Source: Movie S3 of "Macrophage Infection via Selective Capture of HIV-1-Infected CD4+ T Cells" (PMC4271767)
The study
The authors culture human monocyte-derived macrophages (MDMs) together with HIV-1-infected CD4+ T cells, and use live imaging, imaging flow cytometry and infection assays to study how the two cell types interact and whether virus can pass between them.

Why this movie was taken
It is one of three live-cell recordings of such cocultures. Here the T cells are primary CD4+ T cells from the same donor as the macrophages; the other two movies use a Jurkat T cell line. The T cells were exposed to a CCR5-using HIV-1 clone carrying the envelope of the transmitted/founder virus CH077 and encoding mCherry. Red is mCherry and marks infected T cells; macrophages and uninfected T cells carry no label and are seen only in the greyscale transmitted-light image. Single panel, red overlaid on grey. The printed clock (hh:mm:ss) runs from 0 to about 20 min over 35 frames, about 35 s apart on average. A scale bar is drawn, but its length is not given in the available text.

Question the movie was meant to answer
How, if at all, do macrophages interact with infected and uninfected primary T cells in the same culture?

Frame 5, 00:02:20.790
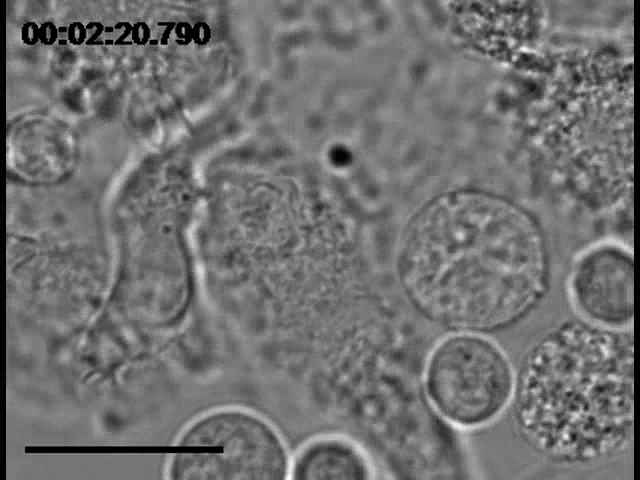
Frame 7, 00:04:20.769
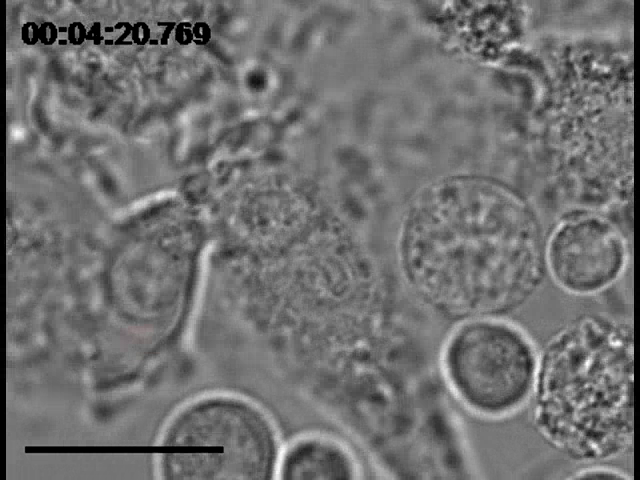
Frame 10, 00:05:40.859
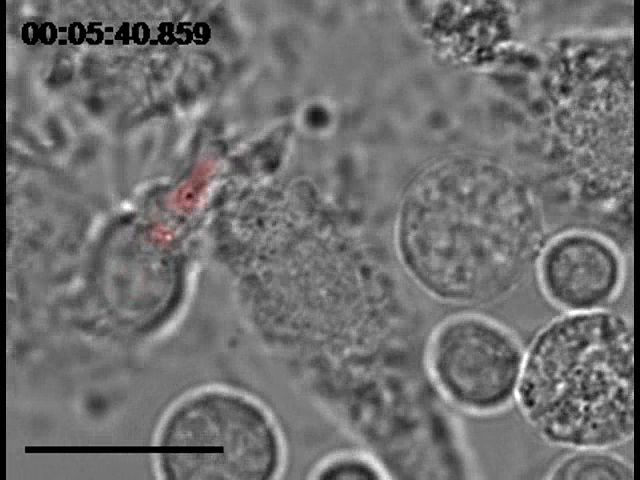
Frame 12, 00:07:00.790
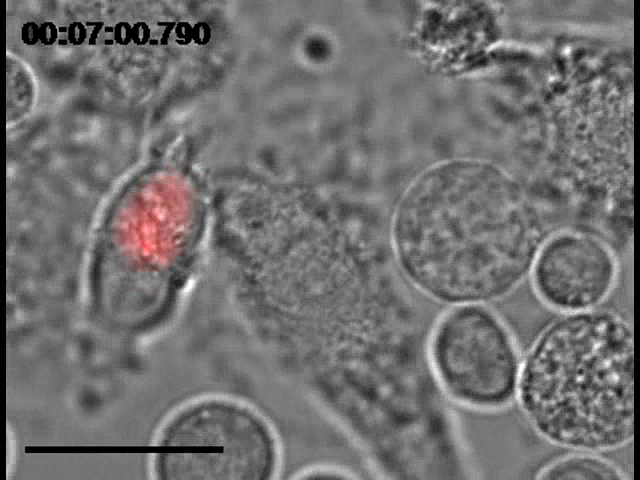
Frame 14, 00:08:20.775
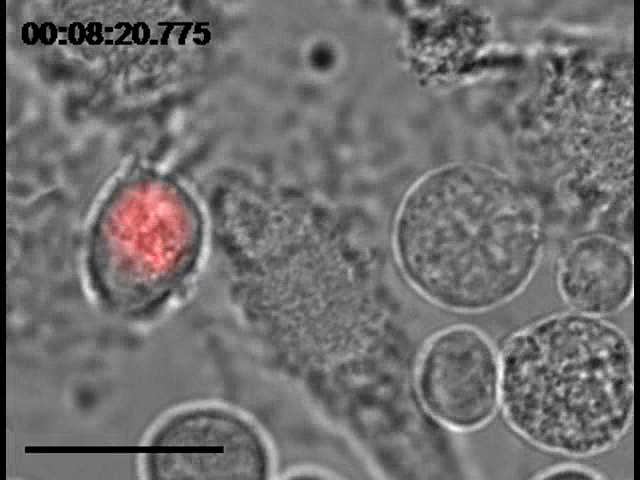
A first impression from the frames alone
MCherry material moves out toward the strand and then back into the body, a possible later moment of uptake or recoil. Frames: mCherry lies over the inner body and faintly along a beaded strand at 5:00, in the neck at 5:20, as a streak in the strand plus a neck spot at 5:40, then as one full oval in the body by 6:20-7:00. A dark lobe at the strand's far end is lost over the same interval. The notes treat this mainly as refocusing. Inference: the ordered path (body, neck, strand, body) could be labelled material on a tether being drawn into the carrier, which would put uptake near 6:00 instead of 0:00-2:20. It could also be a polarised infected cell's own organelle-rich cytoplasm recoiling when the rear releases. Focus change remains a strong alternative because neighbouring outlines also change.

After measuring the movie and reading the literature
Red signal's brief excursion is probably mostly refocusing
In one cell, the red signal from an HIV-infected T cell seems to slide out along a thin neck and back within two minutes, but most of it lights up where one red body soon appears, so this does not show a macrophage pulling in a T cell at six minutes.

What cannot be settled comes first. No membrane is labelled and there is no z-stack, so neither tethered uptake nor refocusing can be proved. My focus substitute was inconclusive: red changes do not follow neighbours' sharpness from frame to frame (rho -0.27 to 0.25, p>0.1), and slower trends disagree in sign.

The order the reader saw is real, in one cell. The red centroid moves from y=248 at 5:00 to 231, then 200 at 5:40, and returns to 208, 223, 230. At 5:40 there is a streak and a neck spot. Far-strand red at 5:00 is below threshold and blocky.

The order does not amount to a journey. Red is essentially absent from 1:20 to 4:20 although granular material stays visible at the neck. It then goes 68k, 22k, 85k, 236k, 389k, 464k. A package that only moves should roughly keep its brightness. Of the red area at 5:00, 5:20 and 5:40, 97%, 98% and 83% lies inside the combined outline of the next three ovals; against the first oval alone, the 5:00 share is only 52%. The simplest reading is one labelled body caught partly, then fully. Red background is exactly zero, so dim light is cut off. A direct control exists: in the Jurkat mCherry movie, the one free red cell seen to leave focus loses its red (88k to undetected), then regains it (6k, 73k), while neighbours stay bright.

Neither that control nor simulated blur makes two pieces or a 48 px shift, and the streak reaches 17.5 px beyond the later ovals. Some real deformation is therefore likely. An infected, polarised T cell recoiling from its strand is a serious rival (32%); red enters a side protrusion again near 15-16 min. Label held in the uropod is known, though not this movement.

Uptake near 6:00 is not supported. Red already overlies the body before the supposed outward step, no closing cup is seen, and 0 of 5 Jurkat uptakes show such a path, two watched closely and three only sampled. The dark lobe was not traced inward. Equally, uptake at 0:00-2:20 is not shown: label can also be hard to see during a real uptake, as in the GFP movie.

The paper calls this movie engulfment of one primary T cell, with no timing or path found in text, Figure 1 or the supplement text. I rate it mainly a focus and display effect, at 55%, plus a small real deformation of untested cause.

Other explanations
1. Infected, polarised T cell (or small multinucleate cell) whose rear cytoplasm enters the trailing strand and recoils, about 32%. For: ordered centroid path, two-piece frame 10, round nucleus-like zone away from the red, red in a protrusion again in frames 24-26. Against: 23-fold change in signal, and most red already within the later footprint. Untested: no T cell surface label. It can coexist with the best explanation.
2. Tethered labelled material drawn into a macrophage, uptake near 6:00, about 8%. For: order of appearance; dark lobe lost. Against: red already overlies the body at 5:00 before the outward step; strand red below threshold; no cup or closing membrane seen; 0 of 5 Jurkat uptakes show this path. Not excluded: macrophage membrane is unlabelled.
3. Acquisition or display artefact alone (exposure, compression, stale red), about 5%. For: zero background, blocky chroma. Against: red shape changes every frame and follows the cell afterwards.
Uptake at 0:00-2:20 is not shown either. In mmc2, the first GFP cell cannot be separated from the MDM for several minutes during its uptake (about 6-14 min, sampled frames), so loss of label in frames 4-7 could in principle accompany uptake as well as refocusing.

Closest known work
Nearest opened: PMC2965768 (passages). Gag-YFP stays in the uropod of migrating primary T cells for almost 30 min, and uropods hold contacts for over 20 min. Same: polarised infected or Gag-expressing T cell with label at the rear. Differs: membrane Gag rather than mCherry, T cell targets, no out-and-back movement. Left as new: at most one possible 40-120 s excursion of mCherry in one cell, not separable from refocusing.
PMC4271767 (source, passages): whole-cell engulfment; excursion not described.
PMC4690882 (passages): infected T cells and small syncytia change shape and elongate in 3D gels; no macrophage.
PMC6867896 (passages): infected T cells transfer content to myeloid cells by fusion; nothing here tests it.
PMC8406190 (passages): Vpu-aided capture of infected T cells by MDMs; confocal images, not this timing.
PMC3236877 (opened): same group's meeting abstract on phagocytosis of dying infected T cells.
PMC13117700 (search listing only): macrophage extension and backtracking on microneedles.

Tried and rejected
Following total red as a conserved mass: changes 23-fold. Grey fine texture to track the granular body by number: only visual, because cell edges and the nearby macrophage dominate. Neighbour sharpness as a focus gauge: no frame-to-frame relation and conflicting signs; this does not support the focus reading. Camera drift: vertical steps of at most 2.8 px in frames 7-12. Duplicate frames: none, successive frames differ by 12-19 grey levels. Blur plus floor: explains dimming, not the two pieces. mmc3 free-cell tracker switched identity at frame 3 and lost the cell at times, so frames 11-23 were re-measured by component. Earlier wording that engulfed cells stay continuously visible is withdrawn for mmc2, where the first GFP cell is hard to separate for minutes.

